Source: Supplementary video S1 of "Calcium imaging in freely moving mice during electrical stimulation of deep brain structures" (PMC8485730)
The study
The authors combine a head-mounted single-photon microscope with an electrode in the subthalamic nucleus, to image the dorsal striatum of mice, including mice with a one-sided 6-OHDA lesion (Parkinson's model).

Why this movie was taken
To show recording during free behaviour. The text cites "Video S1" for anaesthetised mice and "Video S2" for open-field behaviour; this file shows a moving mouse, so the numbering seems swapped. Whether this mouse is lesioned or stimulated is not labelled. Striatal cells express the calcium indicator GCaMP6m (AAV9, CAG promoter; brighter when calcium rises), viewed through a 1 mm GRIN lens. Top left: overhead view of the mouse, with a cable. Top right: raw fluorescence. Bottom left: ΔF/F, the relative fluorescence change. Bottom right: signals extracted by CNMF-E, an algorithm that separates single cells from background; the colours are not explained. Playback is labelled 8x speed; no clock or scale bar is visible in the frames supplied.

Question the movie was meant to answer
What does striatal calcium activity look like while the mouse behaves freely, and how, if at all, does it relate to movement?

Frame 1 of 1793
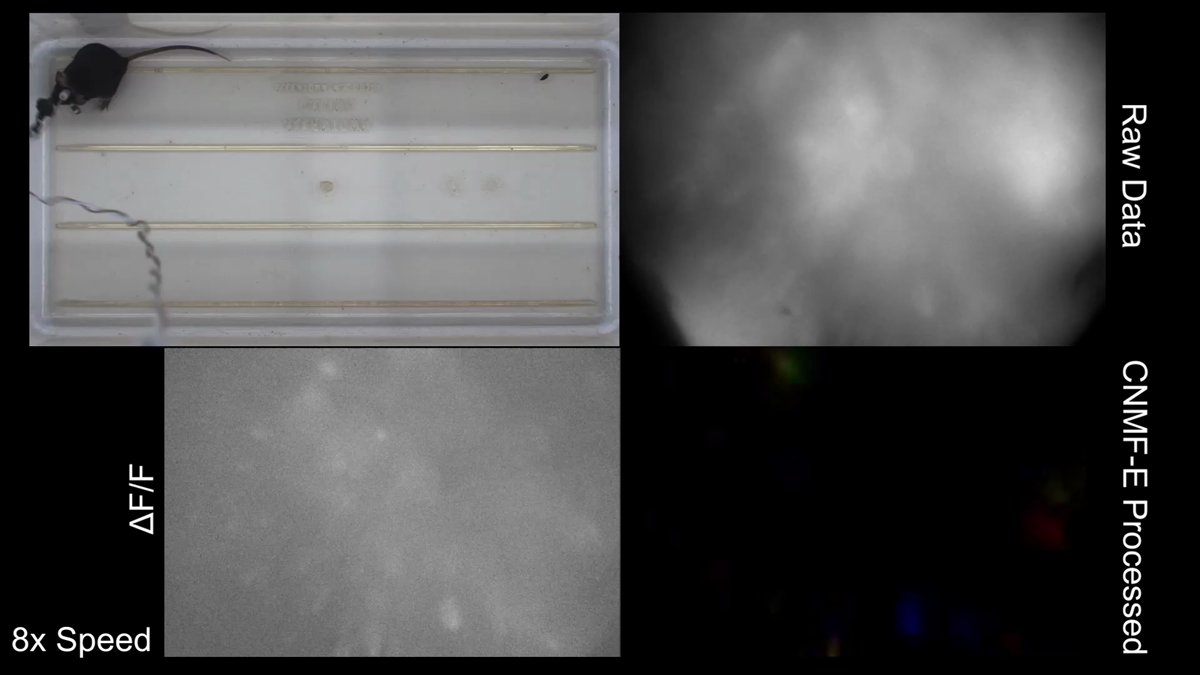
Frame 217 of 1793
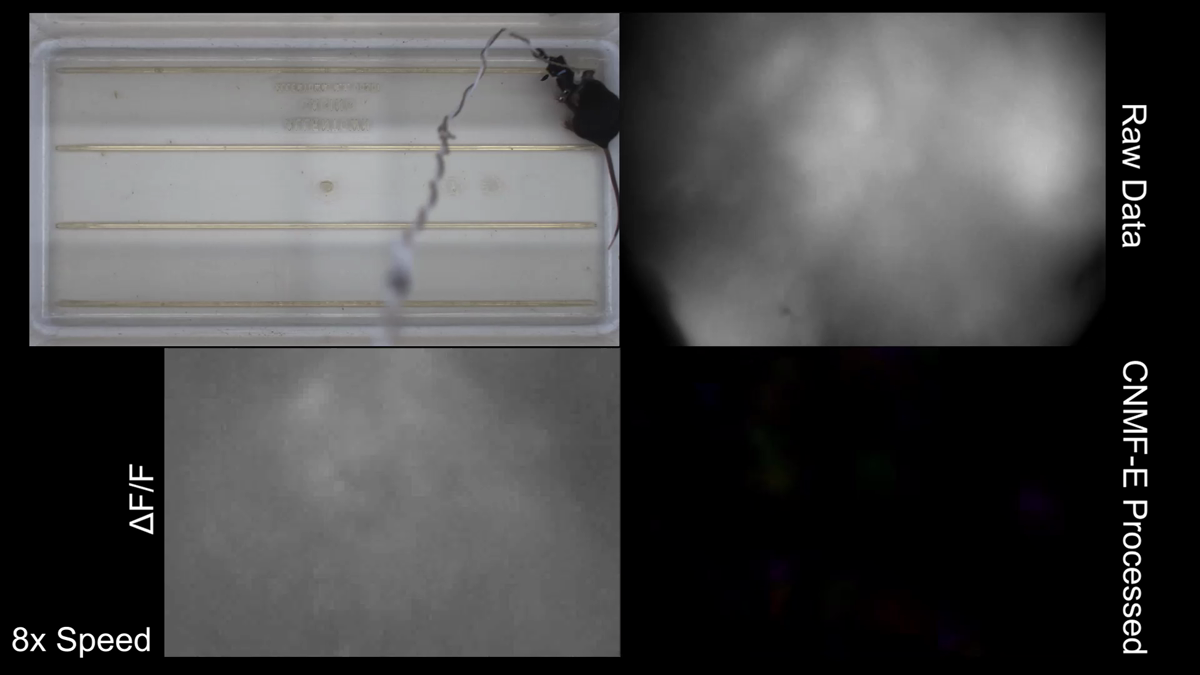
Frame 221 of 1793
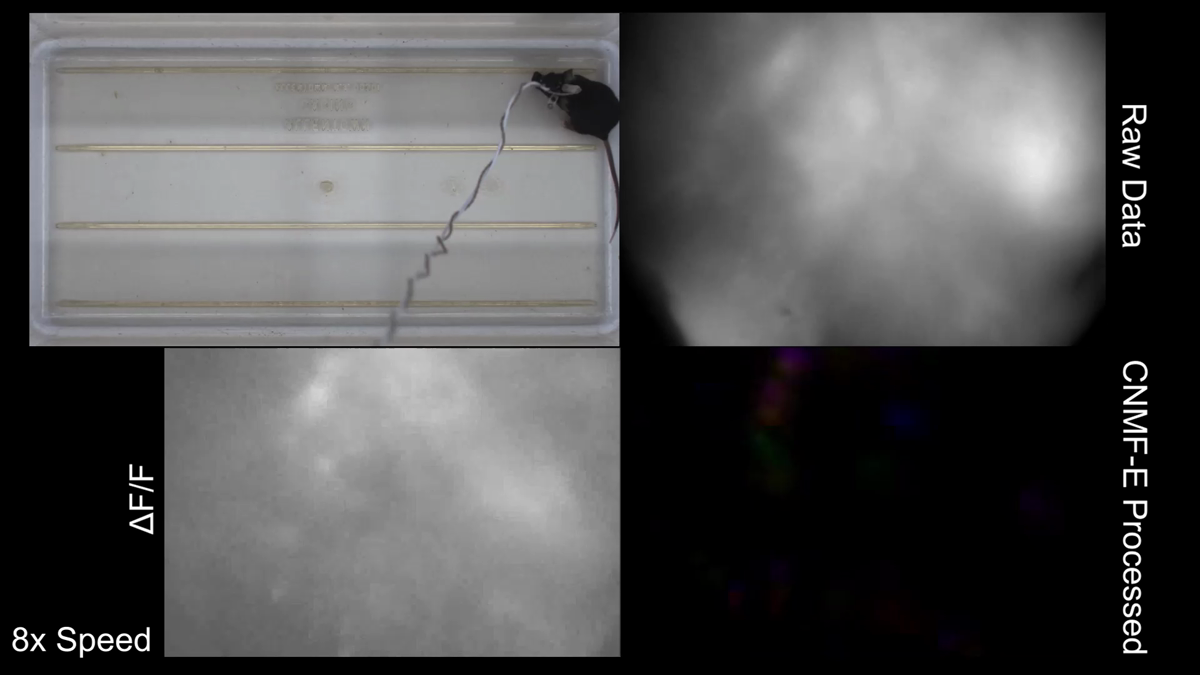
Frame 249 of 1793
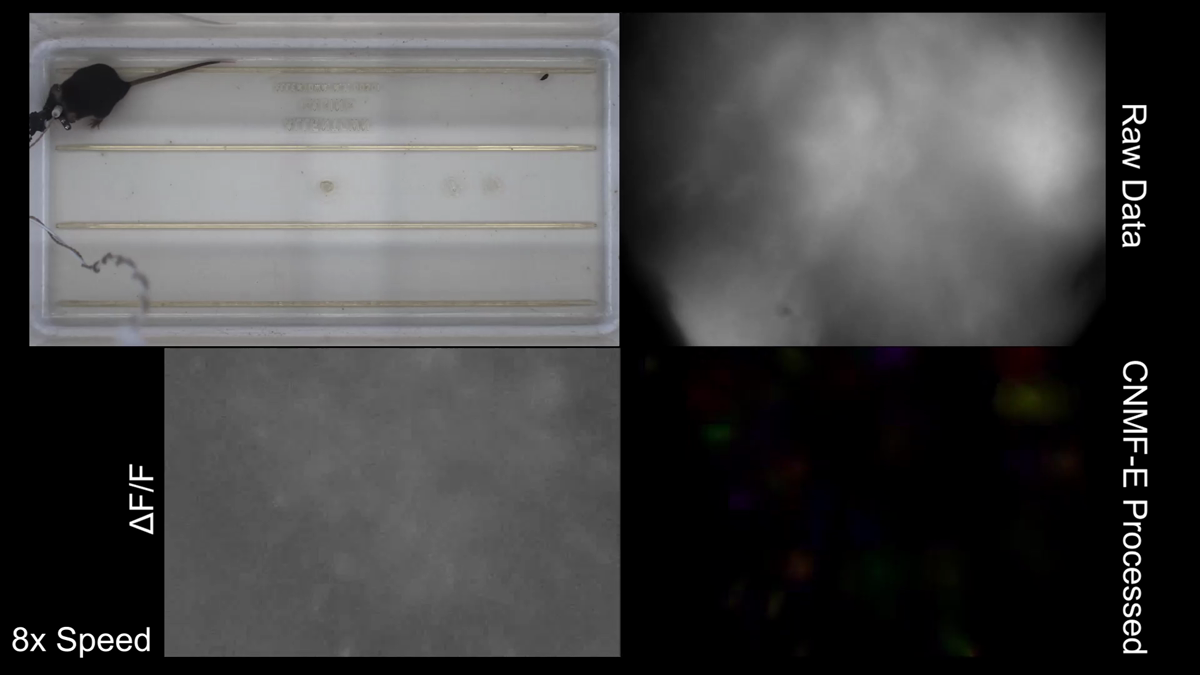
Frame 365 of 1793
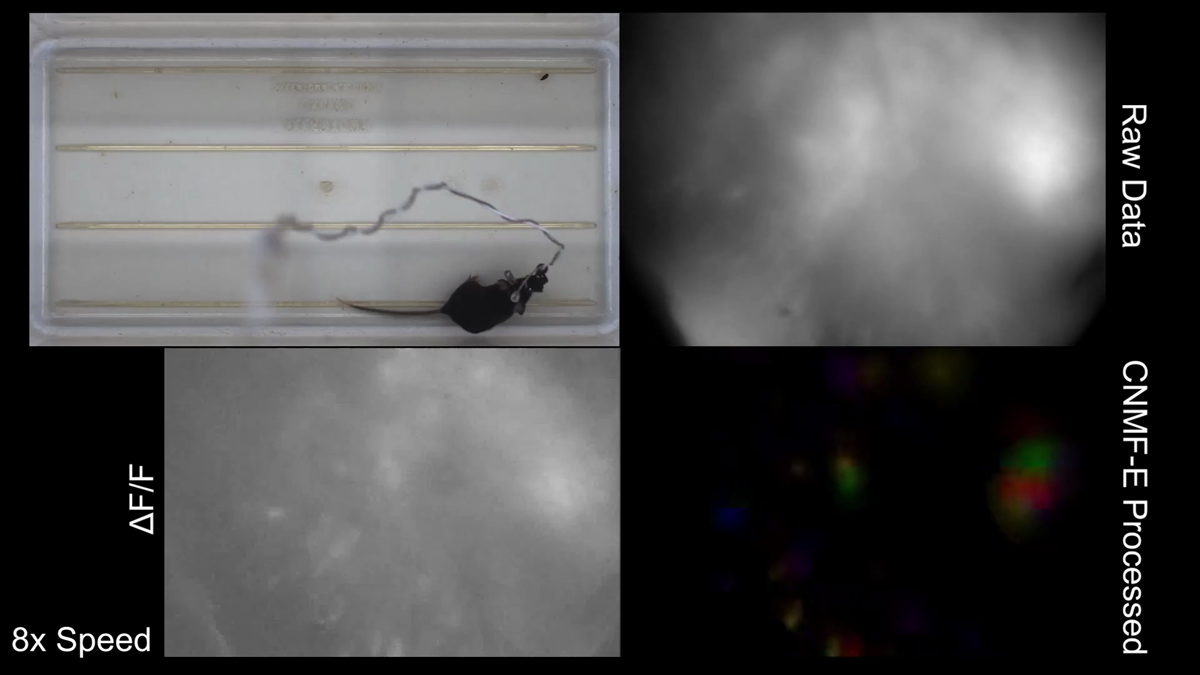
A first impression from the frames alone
A small set of recurring cells appears in changing combinations. Seen: the edge cell of the notes lights up at the same place in about eight events. In the contact sheets, other compact spots also seem to return to fixed places: a central one at 1 and 805-820, another at 103, 769, 1229 and 1793, another at 52, 359-365 and 1025-1033, and an upper one at about 221, 461, 521, 805, 1117 and 1588-1690. Pairings differ: the edge cell is bright with the central cell at 805 but with a different cell at 1793. Established: spiny neurons usually fire sparsely, and ensembles are action-related. Inference: a few easily recruited neurons may take part in several ensembles, rather than each behaviour having its own private set. High expression, superficial position or interneuron identity could also make the same cells stand out.

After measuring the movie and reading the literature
A few cells recur; no fixed partners detected
In one freely moving mouse, four of the five named striatal cells really do light up repeatedly at fixed places, but among 34 measurable spots we could not detect partnerships beyond those expected if each spot kept its own event rate and joined in by chance.

Striatal projection neurons fire sparsely. A few cells that keep returning in different company could be members of several action ensembles, or simply busier or brighter than their neighbours.

Recurrence is real for four of the five named cells. The field barely moves (shift SD about 0.1 px). The edge cell returns to one footprint in 13 gated events, and its trace matches the raw panel (r=0.97). Three others return where the reader saw them, one frame being marginal. The fifth, the 'upper one', matches in one of seven frames; neighbours were merged. Panel colours cannot settle identity, because they are reshuffled about every 56 frames.

Participation looks uneven: five of 34 footprints give 41% of 114 events, against 28% for equal rates. Brightness explains part of this (rho 0.59). The skew survives thresholds relative to each cell's own peak but vanishes under noise-scaled ones, which penalise busy cells.

The ensemble reading needs scored behaviours and cell identity, and neither is available. What could be tested was pairing. Two to five of 545 pairs pass p<0.01 where 5.4 are expected. Total co-activity does exceed circular shifts at two of three thresholds, but shuffling identities while keeping event times and cell counts removes the excess (p about 0.3). The excess is therefore shared timing. Movement is the likely cause, since the whole-field signal follows speed (rho 0.75); that link is inferred.

Sensitivity is moderate. A planted trio sharing three events is found in 25 of 25 runs and a pair sharing five in 25 of 25, but a pair sharing three in only 6 of 25. Small, occasional ensembles are not excluded. In S2, where stimulation drives cells together, co-activity is unmistakable (111 of 171 pairs).

The edge cell follows neither speed nor field (rho 0.04, -0.01). It has no more partners than chance (14 against 15.4), and distinct partners are if anything few (8 against 11.8, p=0.09). It is alone in six of 13 events, also near chance. I infer an independently active, visible cell of unknown type.

The source paper plots rasters and unequal single-cell traces and says CNMF-E traces are not highly correlated; it does not analyse combinations in what I read. Tiroshi and colleagues already report changing subsets, overlap consistent with independent recruitment and very low pair correlations, in more animals and with scored events. Nothing of substance is left as new. The finding is a mostly accurate visual impression from one mouse, with an ordinary explanation.

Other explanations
(a) Cells shared across several action ensembles (first reader): about 15%. No excess pairing, and the edge cell has no excess of partners (p=0.70); but small ensembles are below power and behaviours were not scored.
(b) Visibility (expression, depth) alone makes the same cells stand out: about 25%, overlapping the main account. For: rho 0.59 with amplitude, Fano 0.86 with MAD-scaled thresholds. Against: Fano 1.6-2.6 with relative thresholds.
(c) Edge cell is an interneuron: about 10%, untestable. Intervals more regular than random at some thresholds (CV 0.43-0.62, p 0.003-0.08), one of 34 cells, not significant after correction; CAG promoter is not cell-type specific.
(d) Motion or ΔF/F artefact: <3% for the four cells (stable field, fixed footprints, slow decays; raw r=0.97 measured for the edge cell only).
(e) Merged neighbours: true for 1 of 5 named cells.

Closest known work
Nearest: PMC11057506 (Tiroshi 2024), opened in passages. Same: freely moving mice, striatal miniscope; differing subsets engaged moment by moment, overlap between movement and cue responses consistent with independent recruitment, very low pairwise correlations, 27% of cells movement-responsive. Differs: sparse GCaMP6f, many sessions, scored events. What is left as new here: nothing of substance, only the same kind of result in one more movie.
PMC8163504 (2021), opened in passages: individual locomotor bouts recruit only a subset of a larger active ensemble; head-fixed two-photon.
PMC10435545 (2023), opened in passages: similar behaviours share ensembles, dissimilar ones overlap mildly; open field, pathway-resolved.
PMC6767564, opened in passages: a group of neurons dominates the pattern after dopamine loss; not a test of recurrence in freely moving mice.
PMC12844889: search abstract only. Klaus 2017, Barbera 2016, Parker 2018: seen only as citations.

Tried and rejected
CNMF-E colours as identity: reshuffled. Edge events locked to colour blocks: no (Rayleigh R 0.06-0.22). MAD-scaled thresholds: biased against busy cells, result still reported. First S2 pass caught the panel border; redone. S2 co-activity used 19 printed spots chosen for repeat events: 111 of 171 pairs share >=2 events vs 3.9 by shift; identity shuffle also rejects, but that shuffle can put one cell twice in one event, which lowers the null in synchronous data, so S2 is a crude positive control. My earlier argument that the edge cell often fires alone is withdrawn: chance gives nearly as many.

